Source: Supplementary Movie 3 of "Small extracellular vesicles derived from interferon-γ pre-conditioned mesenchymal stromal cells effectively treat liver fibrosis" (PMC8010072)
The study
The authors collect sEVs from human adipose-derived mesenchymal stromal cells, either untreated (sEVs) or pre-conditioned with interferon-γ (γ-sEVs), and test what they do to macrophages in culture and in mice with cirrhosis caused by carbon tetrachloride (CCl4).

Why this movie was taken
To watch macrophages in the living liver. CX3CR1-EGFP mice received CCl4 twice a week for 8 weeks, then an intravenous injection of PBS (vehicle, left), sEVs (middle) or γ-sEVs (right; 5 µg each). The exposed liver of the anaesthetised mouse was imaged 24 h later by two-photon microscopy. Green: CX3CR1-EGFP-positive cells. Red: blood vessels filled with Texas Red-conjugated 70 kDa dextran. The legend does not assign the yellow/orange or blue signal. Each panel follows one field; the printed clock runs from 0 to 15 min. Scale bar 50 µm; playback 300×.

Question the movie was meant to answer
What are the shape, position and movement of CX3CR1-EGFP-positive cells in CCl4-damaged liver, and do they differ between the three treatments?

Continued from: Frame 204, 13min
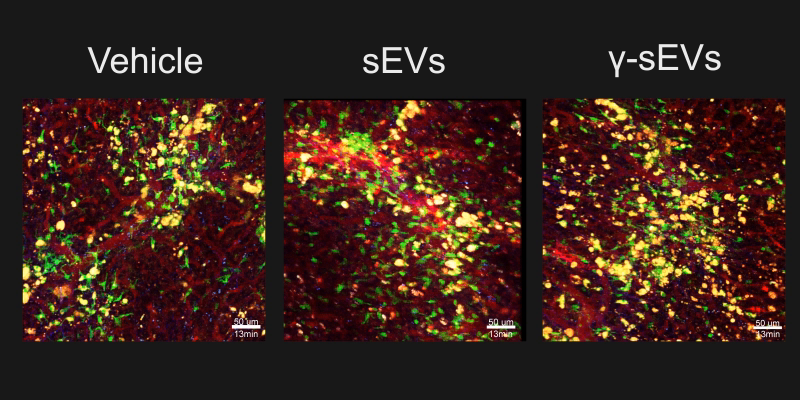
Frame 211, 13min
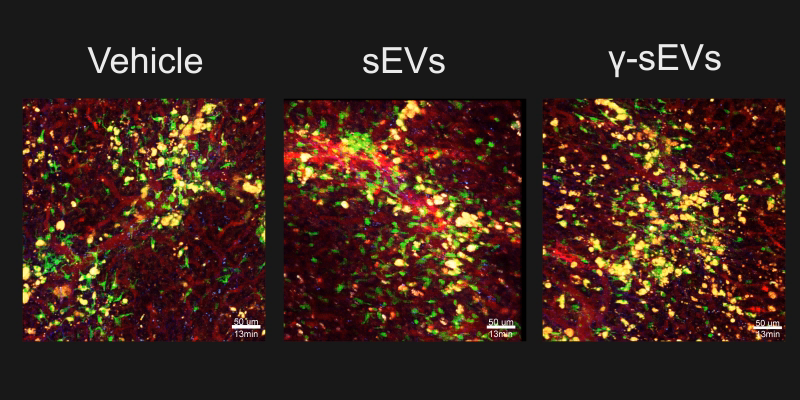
The CX3CR1-EGFP cells show no change in any of the three livers because this is one held image, and the clock still reads 13 min. Dextran and the round bodies are equally unchanged, so its stillness adds no evidence about motility, like the held interval at 9 min.

The vehicle liver's layout is still informative. Its EGFP cells and round bodies are concentrated in two groups joined by the large vessel, whereas the neighbouring hepatocyte territory, threaded by dextran-filled sinusoids, holds only scattered cells. In other CCl4 studies, macrophages gather where hepatocytes have died and along scar septa linking central veins. These groups could mark such a septum, but neither the vessel type nor scar is identified here, so that remains a guess.

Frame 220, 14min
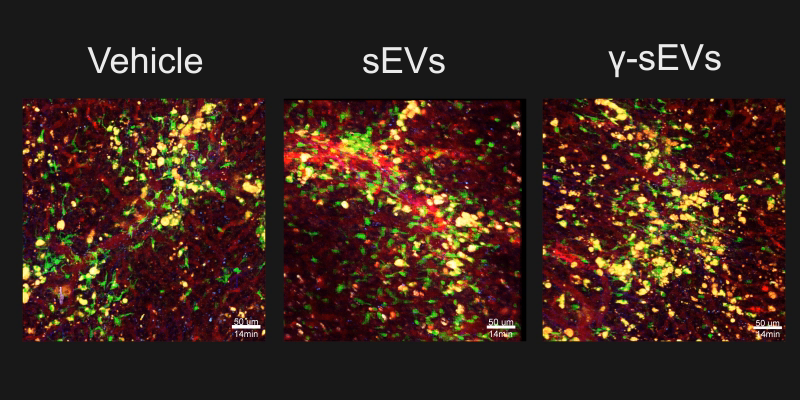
The branched CX3CR1-EGFP cells over the vehicle vessel keep their bodies and main arms in place at fourteen minutes, with thin processes reaching toward one another, while the sEV liver holds its largest number of shifting cells so far. There, small rounded and elongated EGFP cells occupy new places between settled cells and round bodies that have not moved. In the γ-sEV liver, a new rounded cell settles near the edge of the field and others pass along a vessel branch.

The branched shape and lasting residence of the vehicle cells broaden their possible origins. In other studies, healthy mouse liver also contains sessile, branched CX3CR1-positive macrophages in its capsule and around central veins, and some dendritic cells express CX3CR1. The first note leaned too heavily on monocyte-derived macrophages: EGFP and shape cannot separate recruited from resident cells, and imaging through the exposed surface could include capsular ones. Mobile cells are better candidates for blood monocytes.

Nearby vehicle sinusoids lose some clarity and the pale streak sharpens, so a small depth shift is likelier there than a vascular response.

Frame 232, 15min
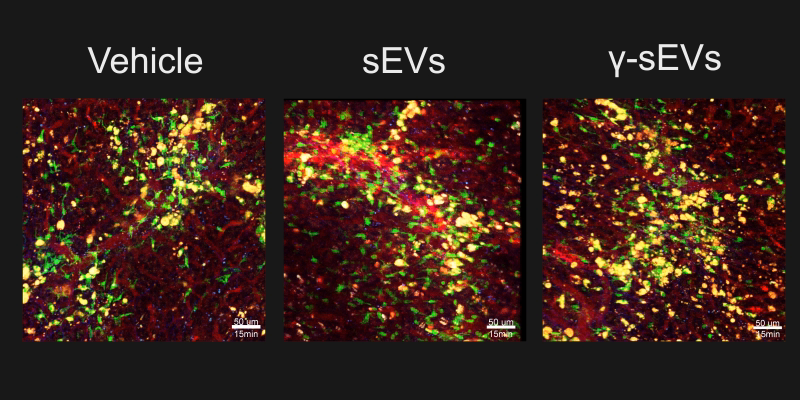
The CX3CR1-EGFP cells end as two populations: a large sessile one in all three livers and a mobile one that is most obvious in the sEV liver. The branched vehicle cells, the sEV cluster and the γ-sEV focus keep their places relative to round bodies. The vehicle tissue has slid about 7 µm as a block, which should not be read as migration. Between settled cells, rounded EGFP cells have come and gone by the dozen in the sEV field, a few per image in the γ-sEV field and only rarely in the vehicle field.

In this last step the sEV field still holds many such cells, and in the γ-sEV field a rounded cell shifts along a dextran-filled channel. Near the vehicle vessel, the pale streak again gives way to a diffuse patch, so depth probably shifted there; the slender process still leads to its round body.

Fifteen minutes at 24 h cannot show earlier recruitment or altered macrophage function. The difference in traffic could reflect treatment, but with one field each it could equally reflect region, depth or local blood flow.

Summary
In livers scarred by repeated CCl4 injury, CX3CR1-EGFP cells gather around vessels and groups of bright round bodies. Most are settled, probably macrophages either recruited or resident, and from there they could sustain scarring or clear debris and matrix. At 0 min, vehicle cells are mostly branched along a large vessel, many sEV cells are shorter and partly clustered beside a vessel, and γ-sEV cells lie between abundant round bodies. These cells keep their places for 15 min.

A second population moves. Rounded or elongated EGFP cells appear, crawl, reverse and vanish between the settled ones. One travels along a vehicle sinusoid near 5 min, a γ-sEV cell leaves and returns to a round body at about 4 min, and an sEV cell breaks away from its neighbour by 8 min. From about 11 min more of them crowd the sEV field. CCl4-fibrotic liver is known to hold process-bearing stationary and amoeboid mobile CX3CR1-GFP cells (PMC10945343), so the movers are probably monocytes in or beside sinusoids. Dextran fades gradually from the start in the large vehicle and γ-sEV vessels, but not in the sEV vessel.

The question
The movie answers this partly. For movement, settled cells stay put in all three livers, but traffic of mobile cells differs: about 14 per image in the sEV field, 3 in the γ-sEV field and one or fewer in the vehicle field, whereas the same count finds fewer than one round body changing per image. sEV cells followed for 1.5 min or more moved at about 5 µm per minute. For shape and position, vehicle cells look more branched, sEV cells form a perivascular cluster with many compact cells around it, and γ-sEV cells form a dense focus with round bodies. Yet a slender sEV cell lies along the vessel throughout, and γ-sEV cells have long processes, so shapes overlap. With one field each and shifting depth, neither the traffic nor the shapes can be assigned to treatment.

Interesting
1. Mobile EGFP cells are most numerous in the sEV field and increase after 11 min, while nearby round bodies and settled cells hold still. sEVs might promote monocyte arrest or crawling, or this region may simply carry more blood monocytes. I am confident of the movement, not of its cause. Several fields per mouse, z-stacks and intravascular anti-Ly6C labelling would test this.

2. Large vehicle and γ-sEV vessels lose roughly a third of their dextran signal while the round bodies stay bright. The bodies are therefore unlikely to be simply plasma-filled, though ceroid or dextran stored in phagocytes remains possible. I am sure of the fading, but depth drift, dextran clearance and reduced flow all remain possible causes. Imaging before dextran injection, lipid and F4/80 staining, and line-scan flow measurements would separate them.

3. A slender EGFP cell lies along the sEV vessel for the whole movie; it only seems to lengthen at 6, 10 and 13 min, when the tissue around it slants too. It may be held on a collagen sheath, but the third signal does not strengthen with it, so confidence is low. Verified second-harmonic imaging with endothelial and stellate-cell labels could test this.

